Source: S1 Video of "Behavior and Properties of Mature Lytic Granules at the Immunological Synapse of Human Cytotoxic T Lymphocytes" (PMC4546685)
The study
The authors combine whole-cell patch clamp (membrane capacitance) with TIRF microscopy in activated primary human CD8 T cells to study the size, movement and exocytosis of lytic granules at the plasma membrane.

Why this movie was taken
It is an example of the TIRF recordings. The cell expresses granzyme B-mCherry, a label for lytic granule content (shown in grey), and sits on a coverslip coated with anti-CD3/anti-CD28 antibodies, which induces an immune synapse there. TIRF shows only fluorescence close to the coverslip; unlabelled organelles are not seen. The pipette supplies about 2 µM free calcium; the bath is nominally calcium-free, at room temperature. Single panel, cropped to about 8.3 by 7 µm. Images were taken at 10 Hz (75 ms exposure); the movie lasts 17 s and begins 15 s after break-in to the whole-cell mode. White scale bar 5 µm.

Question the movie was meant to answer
How do individual labelled granules behave at the coverslip contact, and do any release their content, and if so when and where?

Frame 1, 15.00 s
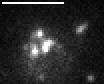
A cytotoxic T lymphocyte kills by delivering perforin and granzymes from lytic granules, acidic secretory lysosomes, into the cleft facing its target. Here the anti-CD3/anti-CD28 coverslip stands in for the target: receptor engagement is known to clear cortical actin from the contact centre and draw the centrosome, with its microtubule-borne granules, toward the membrane [PMC4448150]. Granules then tether, are primed by factors such as Munc13-4, and fuse through SNAREs when calcium rises [PMC10233144]. The pipette bypasses the normal calcium entry through Orai channels by dialysing about 2 µM calcium into the cytosol, so the experiment asks which granules already at the membrane can fuse. Fusion should appear as abrupt loss of granzyme B-mCherry with a cloud of content spreading in the cleft; slow dimming would instead suggest retreat from the evanescent field.

Fifteen seconds after break-in, several granules already lie within a few hundred nanometres of the membrane. Three bright structures cluster within about 2 µm, the elongated one probably two or more touching granules. Two dimmer ones sit about 3 and 4.5 µm from it, and a faint granule lies about 2 µm below the cluster. Fainter spots and haze around the cluster are probably granules lying deeper. One frame cannot show whether any are docked, moving or fusing.

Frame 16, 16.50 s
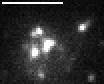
The labelled granules stay at the membrane and none releases its content: every bright structure persists through these 1.5 s, with no abrupt loss or spreading cloud. About 2 µM calcium is evidently not enough to make them all fuse at once, probably because most are not yet docked and primed.

They are not inert, however. The faint granule below the cluster strengthens slowly and then steps up at 16.40 s, to about twice its starting contrast, so it has probably come nearer the membrane. The upper granule of the cluster gains a distinct dimmer neighbour on its outer side, probably one rising from the haze beneath, and the lower-left granule looks somewhat brighter. The outlying elongated structure brightens within the first few frames and stays bright at one end while its faint tail remains dimmer, suggesting two adjacent granules, one of which settled closer to the membrane. The other outlying granule stays steady, so illumination did not simply rise. De-acidification is a less likely cause because mCherry is largely pH-insensitive [PMC4474633]. Lateral movement is slight, consistent with tethering or crowding.

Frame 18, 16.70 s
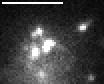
The T cell has probably just released granule content for the first time in this recording. The faint granule below the cluster, which had already strengthened at 16.40 s, brightens further at 16.60 s and elongates toward the cluster within a faint halo of granzyme B-mCherry. By 16.70 s the diffuse signal spreads over several micrometres, densest at this granule and fading outward in all visible directions. Soluble protein escaping through a fusion pore into the thin cleft could spread this far in 0.1 s; an intact granule could not.

The cloud is centred on this granule, so it is the likeliest source, although it remains visible and would still be emptying. Part of the cloud runs past the cropped edge, so a second contributor there cannot be excluded. The bright cluster granules and both outlying ones persist, so none of these has emptied. The dark region above the cluster argues against a general illumination rise, but cell membrane or deeper granules settling toward the coverslip could also raise the haze. Rapid fading would favour release; persistence would favour settling.

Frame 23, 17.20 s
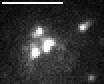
The T cell has almost certainly released the content of one granule. The faint granule below the cluster, still visible within the cloud at 16.70 s, is all but gone by 16.80 s and does not return by 17.20 s. Over its site the granzyme B-mCherry signal falls by about two-thirds in that same 0.1 s, yet the total over the contact hardly changes: the content spreads outward first. The whole cloud then declines with a time constant of about 0.3 s, leaving roughly a third by 17.20 s. Settling of cell membrane or deeper granules would have left a lasting haze, so that alternative is now unlikely, and simple retreat of the granule would not produce a cloud. This granule is therefore the likeliest source, although one beyond the cropped edge could have contributed.

Emptying took only about 0.2 s from the first halo, suggesting a pore wide enough for soluble granzyme to escape quickly and then dilute through the cleft. The cloud is far brighter in total than the granule had looked, so much of its content probably lay beyond the evanescent field. A content label cannot show whether the granule membrane collapsed or resealed empty. The bright cluster and outlying granules keep their content, so fusion here was selective: proximity and calcium alone were not enough, probably because priming differs between granules.

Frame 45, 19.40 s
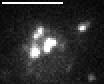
The T cell releases no more granule content over these 2.2 s: no new granzyme B-mCherry cloud appears, and all the bright granules persist. The rest of the first cloud clears by about 17.8 s; the faint haze that remains below the cluster was there before the release, so it is probably deeper granules or out-of-focus label rather than trapped content. The emptied granule does not reappear and no labelled granule visibly takes its place, so retreat and return is even less likely, and refilling of a release site is not quick here.

The remaining granules reposition by small steps. The dim neighbour of the upper granule brightens from about 17.9 s and stays a distinct spot, probably because it has moved nearer the membrane, while the pair stays together. The lower-left granule enlarges from 17.6 s, is largest near 17.9 s and has mostly shrunk back by 19.4 s, as if it or a granule against it came close and drew back. The outlying granule's tail fades after about 19.0 s, as if its partner drew in or tilted away from the membrane. Being close to the membrane still does not commit a granule to fusion.

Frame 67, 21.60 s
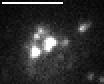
The T cell keeps rearranging its granules at the membrane without releasing more: no granzyme B-mCherry cloud appears, and no bright granule vanishes abruptly. The upper pair of the cluster dims gradually over about 2 s, its upper member most, while both stay in place. The outlying granule with the tail also fades. Such slow loss without spreading fits a granule backing a short way out of the evanescent field, unlike the earlier emptying in about 0.2 s. Bleaching may contribute, and slow leakage through a narrow pore cannot be excluded.

Other granules approach meanwhile. Beside the large central structure, a faint spot becomes distinct from about 20.1 s and brightens to 21.6 s, probably a granule rising toward the membrane. Another edges into view past the outer dim granule from about 20.5 s, suggesting slow lateral movement, whether by motor transport or drift. Granules therefore seem to exchange between membrane and deeper cytoplasm, and arrival does not bring immediate fusion, as expected if docking and priming must follow.

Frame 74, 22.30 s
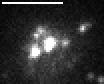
The T cell holds its granules at the membrane for these 0.7 s, with only a hint of release in the last frame: every labelled granule persists, and no granzyme B-mCherry cloud spreads as it did at 16.7 s. The two brightest structures are saturated in the display, so a partial loss of their content could go unseen.

The fading of the upper pair and of the outlying tailed granule has largely levelled off, with only flicker left. This fits granules that backed off slightly and are now held there better than steady leakage through a narrow pore, though 0.7 s is short. The granule beside the large central structure keeps brightening and stays put, so it has probably settled near the membrane, still without fusing. At 22.30 s a faint haze gathers within about 1 µm of the upper part of the central structure, more than in the preceding frames, and reaches toward the upper granule. Its position suggests content just starting to escape from the central structure, though one frame cannot exclude a small shift in depth.

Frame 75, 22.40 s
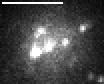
The T cell is probably releasing content a second time, now from the large central structure of the cluster. Within 0.1 s this structure loses much of its upper part, while diffuse granzyme B-mCherry spreads several micrometres around the cluster, reaching the previously dark area above it and fading outward. The distant granules barely change, so illumination did not simply rise. Local loss together with a surrounding cloud fits soluble granzyme escaping through a fusion pore into the cleft better than retreat from the membrane.

The lower part of the structure stays bright, either because it is still emptying or because a second, intact granule lies against the one that fused. The upper granule and the one beside the central structure brighten without vanishing, probably partly because the cloud adds to their signal, though either could also be fusing or moving closer. The slight haze at 22.30 s may therefore have been the first escape, from the central structure rather than the upper granule. Rapid clearing of the cloud would confirm release.

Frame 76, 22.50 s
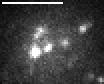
The T cell has almost certainly completed its second release, from the upper part of the large central structure. Over the fusion site the granzyme B-mCherry cloud loses about two-thirds of its signal within 0.1 s, while the total over the contact falls by only about a fifth, as expected of soluble protein that spreads outward through the cleft before it leaves. Granules settling toward the membrane would not redistribute this way. As in the first event, emptying took roughly 0.2 s or less, leaving haze over the whole contact that is thin between the upper pair and the central structure.

What remains there is a compact, still bright spot with the upper part gone, so the structure was probably two touching granules, of which one fused. A single granule still partly full is less likely but not excluded. The upper granule and the one beside the central structure dim as the cloud spreads yet stay visible, so their brightening at 22.40 s came probably mostly from the cloud rather than from fusion or approach; partial release cannot be excluded. The lower-left granule remains saturated. Even close neighbours therefore do not visibly empty together, which fits readiness being set granule by granule.

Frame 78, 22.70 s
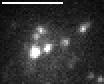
The cleft goes on clearing the granzyme B-mCherry from the second release. The haze left around the cluster at 22.50 s declines to roughly a third of the cloud's peak by 22.70 s, and to about a fifth above the cluster, so clearance over the contact takes several tenths of a second. As after the first event, fast dilution at the source is followed by slower loss, probably as the last soluble protein diffuses out from between the cell and the coverslip or unbinds from surfaces there.

The spot that remains of the central structure keeps its size and stays bright while the cloud fades. A granule still emptying should shrink or keep feeding the cloud, so this favours a separate, intact neighbour, although display saturation could hide a small loss. The upper pair dims a little more, its lower member most, without a new cloud; loss of the overlying haze probably explains much of this, with slight retreat also possible. No further granule fuses in these 0.2 s, which is too short to tell whether one release promotes another.

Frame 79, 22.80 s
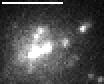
The T cell is probably releasing content a third time, only about 0.4 s after the second. Within 0.1 s a granzyme B-mCherry cloud spreads several micrometres around the cluster, while the distant granules change little, so this is a local burst of escaping soluble protein.

The lower-left granule is the likeliest source: the cloud is densest around it and reaches furthest on its outer side, and a saturated bridge now joins it to the remaining central granule. Saturation hides how much each still holds, so the central granule could instead be emptying, or both could. The upper pair brightens too, probably mostly from overlying cloud. Whichever granule is missing when the cloud clears should be the source.

Two releases so close in space and time could reflect a shared fusion-ready site or one fusion promoting the next, but coincidence is possible.

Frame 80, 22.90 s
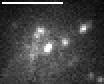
The T cell has almost certainly completed its third release, and the lower-left granule is the source. That saturated granule is gone within 0.1 s, leaving only faint, patchy haze at its site. The granzyme B-mCherry cloud around it falls by about two-thirds over the site but only by about a fifth over the whole contact, again because the content spreads before it leaves. As in the first two events, soluble content apparently escapes from the granule in about 0.2 s or less. The residual haze is mostly content still diffusing out, perhaps with some stuck to surfaces or dim granules lying deeper.

The remaining central granule is again a compact, saturated spot, so the bridge at 22.80 s was mostly escaping content and this granule was not the one that emptied. It now sits about 0.5 and 1.2 µm from two recent fusions without visibly fusing itself, which argues against a simple chain reaction through the cluster. The upper pair also persists as its overlying cloud thins. The lower-left granule had been at the membrane since the recording began, so it waited nearly 8 s there before fusing, consistent with a slow priming step after arrival.

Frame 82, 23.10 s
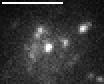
The cleft clears about half of the granzyme B-mCherry left from the third release, and no granule fuses in these 0.2 s. The widespread haze thins steadily without a new cloud but is still well above background at 23.10 s, so, as after the first two events, dilution at the source is fast and loss from the narrow cleft is slower.

The emptied lower-left granule does not return, which again argues against brief retreat. Around its site a weak patch persists, with a faint spot on its outer, lower side that stays in roughly the same place while the general haze thins. Freely diffusing content should not stay so localised, so this is probably dim granules lying deeper, previously hidden by their bright neighbour, or protein stuck to the surfaces.

The central granule stays compact and bright. The upper pair is dimmer than at 22.90 s, probably mainly because the overlying cloud has thinned, and both members remain distinct, so neither has visibly emptied.

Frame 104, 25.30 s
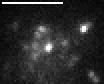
The T cell probably makes a fourth, much smaller release, from the granule beside the central one. Between 23.90 and 24.10 s this granule loses about half its signal, and a weak granzyme B-mCherry haze appears right around it, spreads more than 1 µm and fades over about 0.5 s. That is the pattern of the earlier clouds at roughly a twentieth of their total signal, and retreat from the membrane would not produce it. A faint spot stays in place, so the granule probably emptied only in part, through a narrow or brief pore, or one of two overlapping granules fused.

The haze of the third release reaches background by about 23.7 s. In the upper pair, the lower member brightens until about 24.6 s and then dims, as expected of a granule shifting in depth. The outermost pair draws closer together as the granule at the edge moves inward, and a faint new spot appears about 2 µm outside the cluster near 24 s. The patch where the lower-left granule emptied persists and resolves into two faint spots, which favours deeper granules over stuck protein, though none has brightly replaced the lost one.

The central granule stays bright and compact about 2.4 s after its neighbour fused, further weakening the idea of a chain reaction.

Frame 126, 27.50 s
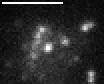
The T cell shows no identifiable release over these 2.2 s: no granzyme B-mCherry cloud spreads, and its brighter granules all persist while shifting near the membrane. The granule beside the central one, which lost half its signal in the small release near 24 s, gradually brightens again in nearly the same place, clearly by 27.1–27.5 s. Lost content could not come back so soon, so either a partly emptied granule is moving nearer the membrane or another granule is rising at the same site. At the site of the first release a faint spot returns from about 25.5 s, within 0.2 µm of the lost granule and some 9 s later, probably another granule arriving there.

The upper pair's lower member brightens until about 26.4 s and then dims, another probable movement in depth. The bright end of the outlying tailed granule fades while its tail becomes more distinct, as expected if two linked or touching granules tilt relative to the membrane. In the outermost pair, the edge granule brightens sharply at 25.4–25.6 s without a cloud and swings roughly 0.4 µm to lie beneath its partner, so these granules are not rigidly anchored. The faint spot outside the cluster fades after about 26.2 s.

The central granule stays bright and nearly stationary, more than 4 s after its neighbour fused. Stable proximity still does not predict prompt fusion.

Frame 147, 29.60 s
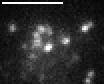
The T cell brings granules up to the membrane at two places and releases no identifiable content over these 2.1 s. About 2.3 µm outside the cluster, where a faint spot had come and gone earlier, a granule brightens steadily from about 28.0 s and is distinct by 28.60 s. It settles within about 0.4 µm of the earlier spot, so it is probably the same granule returning from slightly deeper, though a fresh one is possible. A second spot emerges from about 27.7 s on the inner side of the upper granule, about 0.7 µm from it, and is distinct by 29.60 s. Approach to the membrane therefore continues after four releases, again without prompt fusion.

Within the cluster, the string of dimmer granules below the upper one reorganises: its lower part, beside the central granule, brightens and condenses by 29.60 s, while the spot at its lower end sharpens at 27.80–28.20 s and then fades without a granzyme B-mCherry cloud. These are probably deeper granules shifting in depth. In the outermost pair, the lower granule keeps swinging, about 0.3 µm inward, opening a visible gap, so the two are not rigidly joined. The central granule remains bright, now almost 7 s after the third release.

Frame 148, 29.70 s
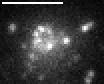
The T cell is probably releasing granule content a fifth time, almost 7 s after the third release and nearly 6 s after the small fourth one. Within 0.1 s a granzyme B-mCherry cloud fills the previously dark middle of the cluster and spreads thinly several micrometres beyond it, while the outlying granules brighten little or not at all. As before, this fits soluble protein escaping into the cleft better than granules settling toward the membrane.

The central granule is the likeliest source. Its bright area shrinks on the side facing the string, where the cloud is dense, leaving a smaller saturated spot displaced about 0.15 µm outward. That spot could be content still escaping or an intact neighbour. The lower member of the string is the main alternative, since it becomes patchy within dense cloud. The upper granules and the one on the far side of the central granule brighten but persist, probably partly from overlying cloud. If the central granule empties, its long wait would mean delayed readiness rather than inability to fuse.

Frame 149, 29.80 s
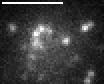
The T cell has almost certainly completed its fifth release, and the central granule is the source. Its saturated spot is gone within 0.1 s, leaving only weak haze at its site. Over that site the granzyme B-mCherry cloud falls by about two-thirds, yet its total over the contact is still somewhat higher than at 29.70 s: the last content has come out and spread. The displaced spot at 29.70 s was therefore probably content still escaping rather than an intact neighbour, although a second granule fusing one frame later is not excluded. Emptying again took about 0.2 s or less, and the thin haze over the whole contact is released content not yet cleared.

The upper granules, the string's lower part and the granule on the far side all remain, so none has fully emptied. The string's lower part is dimmer and more diffuse, mostly because the densest cloud has gone, though a small contribution from it is possible.

The central granule had stayed near the membrane for almost 15 s, 7 s of it after its neighbours fused. It was therefore capable of fusing but became ready late, probably through slow or stochastic priming.

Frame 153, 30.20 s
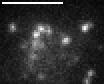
The cleft clears most of the granzyme B-mCherry left from the fifth release, and no granule visibly fuses over these 0.4 s. The haze over the contact has fallen by about half at 30.00 s and to about a quarter at 30.20 s, repeating the time constant of roughly 0.3 s seen after the earlier large releases. The central granule does not return, so retreat followed by re-approach is unlikely, and no labelled granule has replaced it.

The string's lower part keeps fading through the interval, becoming a diffuse patch, while the bright upper granules just above it flicker but persist. Clearing of the cloud cannot explain all of this, because the patch loses more signal than its surroundings. It has probably drawn back from the membrane; slow leakage or partial release during the fifth event remains possible, but no fresh cloud supports it. The granule on the far side and the outlying granules keep their content, so there is again no immediate chain of fusions.

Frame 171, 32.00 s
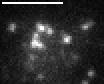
The T cell brings granule material back to the membrane at the lower part of the string and shows no identifiable release over these 1.8 s. The patch that had faded after the fifth event is still diffuse at 30.50 s, brightens clearly by 30.80 s, and is among the brightest structures by 32.00 s. An emptied granule could not recover its granzyme B-mCherry, so this supports retreat followed by return, although fresh granules arriving there would look the same. The patch spans nearly 1 µm and at times resolves into two or more spots, so it probably holds several touching granules.

The upper granule and the newer one that rose on its inner side before the fifth release also brighten and separate more clearly, and the granule outside the cluster holds steady. The outlying tailed granule's bright end fades with its tail still visible, again suggesting tilting. In the outermost pair, the lower granule moves further away, toward the cropped edge. Granules are therefore gathering at the membrane near the former fusion sites, but this approach has not yet led to fusion, and nothing here shows that the releases caused it.

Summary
A cytotoxic T cell kills by moving lytic granules to the synaptic membrane, making some of them fusion-competent, and emptying them into the cleft when calcium permits. Here the pipette supplies calcium and the antibody-coated coverslip stands in for the target. Several granules were already near the membrane at 15.0 s, yet only four large releases and one probable small one were identified over 17 s. A faint granule outside the cluster, which had strengthened shortly before, probably emptied at 16.6–16.8 s. The upper part of the large central structure followed at about 22.3–22.5 s, a neighbouring bright cluster granule at 22.8–22.9 s, and the remaining central granule at 29.7–29.8 s. Each time, granzyme B-mCherry spread across micrometres within about 0.1 s, then cleared from the contact with a time constant of about 0.3 s. The granule beside the central one probably released a little content at 23.9–24.1 s, losing about half its signal with a weak, brief cloud. Other granules shifted in depth, tilted or swung sideways. A granule outside the cluster, faintly seen from about 24 s, came up strongly after 28 s; another rose beside the upper granule, and the cluster's edge brightened again by 32.0 s. Proximity and calcium therefore permitted release without making it immediate; differences in docking or priming probably set the timing.

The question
The movie answers this partly: clearly for whether and when content is released, less so for what limits it. Most labelled granules moved in small steps and kept their content. Four released it abruptly, shown by a cloud followed by a missing granule: 16.7/16.8, 22.4/22.5, 22.8/22.9 and 29.7/29.8 s. A fifth, at 24.0 s, gave a cloud of only about a twentieth of the others and left a dimmer spot behind. The last three large releases occurred within about 1.5 µm of one another in the cluster; the small one lay about 1.5 µm from the central granule. The first was roughly 2 µm from the cluster; its cloud was centred on the faint granule, but the cropped edge hides part of it. Saturation, overlapping granules and 0.1 s sampling could hide other partial or small releases. A content label cannot show docking, priming, pore size or the fate of the granule membrane, and one cell cannot give rates.

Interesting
Waiting at the membrane. Two cluster granules present from the start waited nearly 8 and 15 s before fusing, while the faint granule fused early, 0.2 s after a step in brightness. This could mean slow, stochastic priming. Confidence: moderate, from few events. Test: measure waiting times across many cells, with and without Munc13-4.

Partial and clustered release. The small release could be a brief or narrow pore, or one of two overlapping granules. Confidence: moderate that content escaped, low for the mechanism. Three large releases occurred close together, two only 0.4 s apart, yet the adjacent central granule waited 7 s more; a favourable zone is possible, as is chance, since bright granules were concentrated there. Test: add a granule-membrane label and capacitance to each event, and compare event positions with randomised granule positions while imaging actin, the centrosome and syntaxin-11.

Reversible approach. Granules faded and brightened in place, a faint spot returned at the first release site about 9 s later, and material gathered again at the cluster's edge after the last release, as if they exchange with a deeper pool. Confidence: moderate for depth movement, low for replenishment triggered by release. Test: photoactivate deeper granules, image in 3D alongside TIRF, and perturb microtubules or Rab27a.

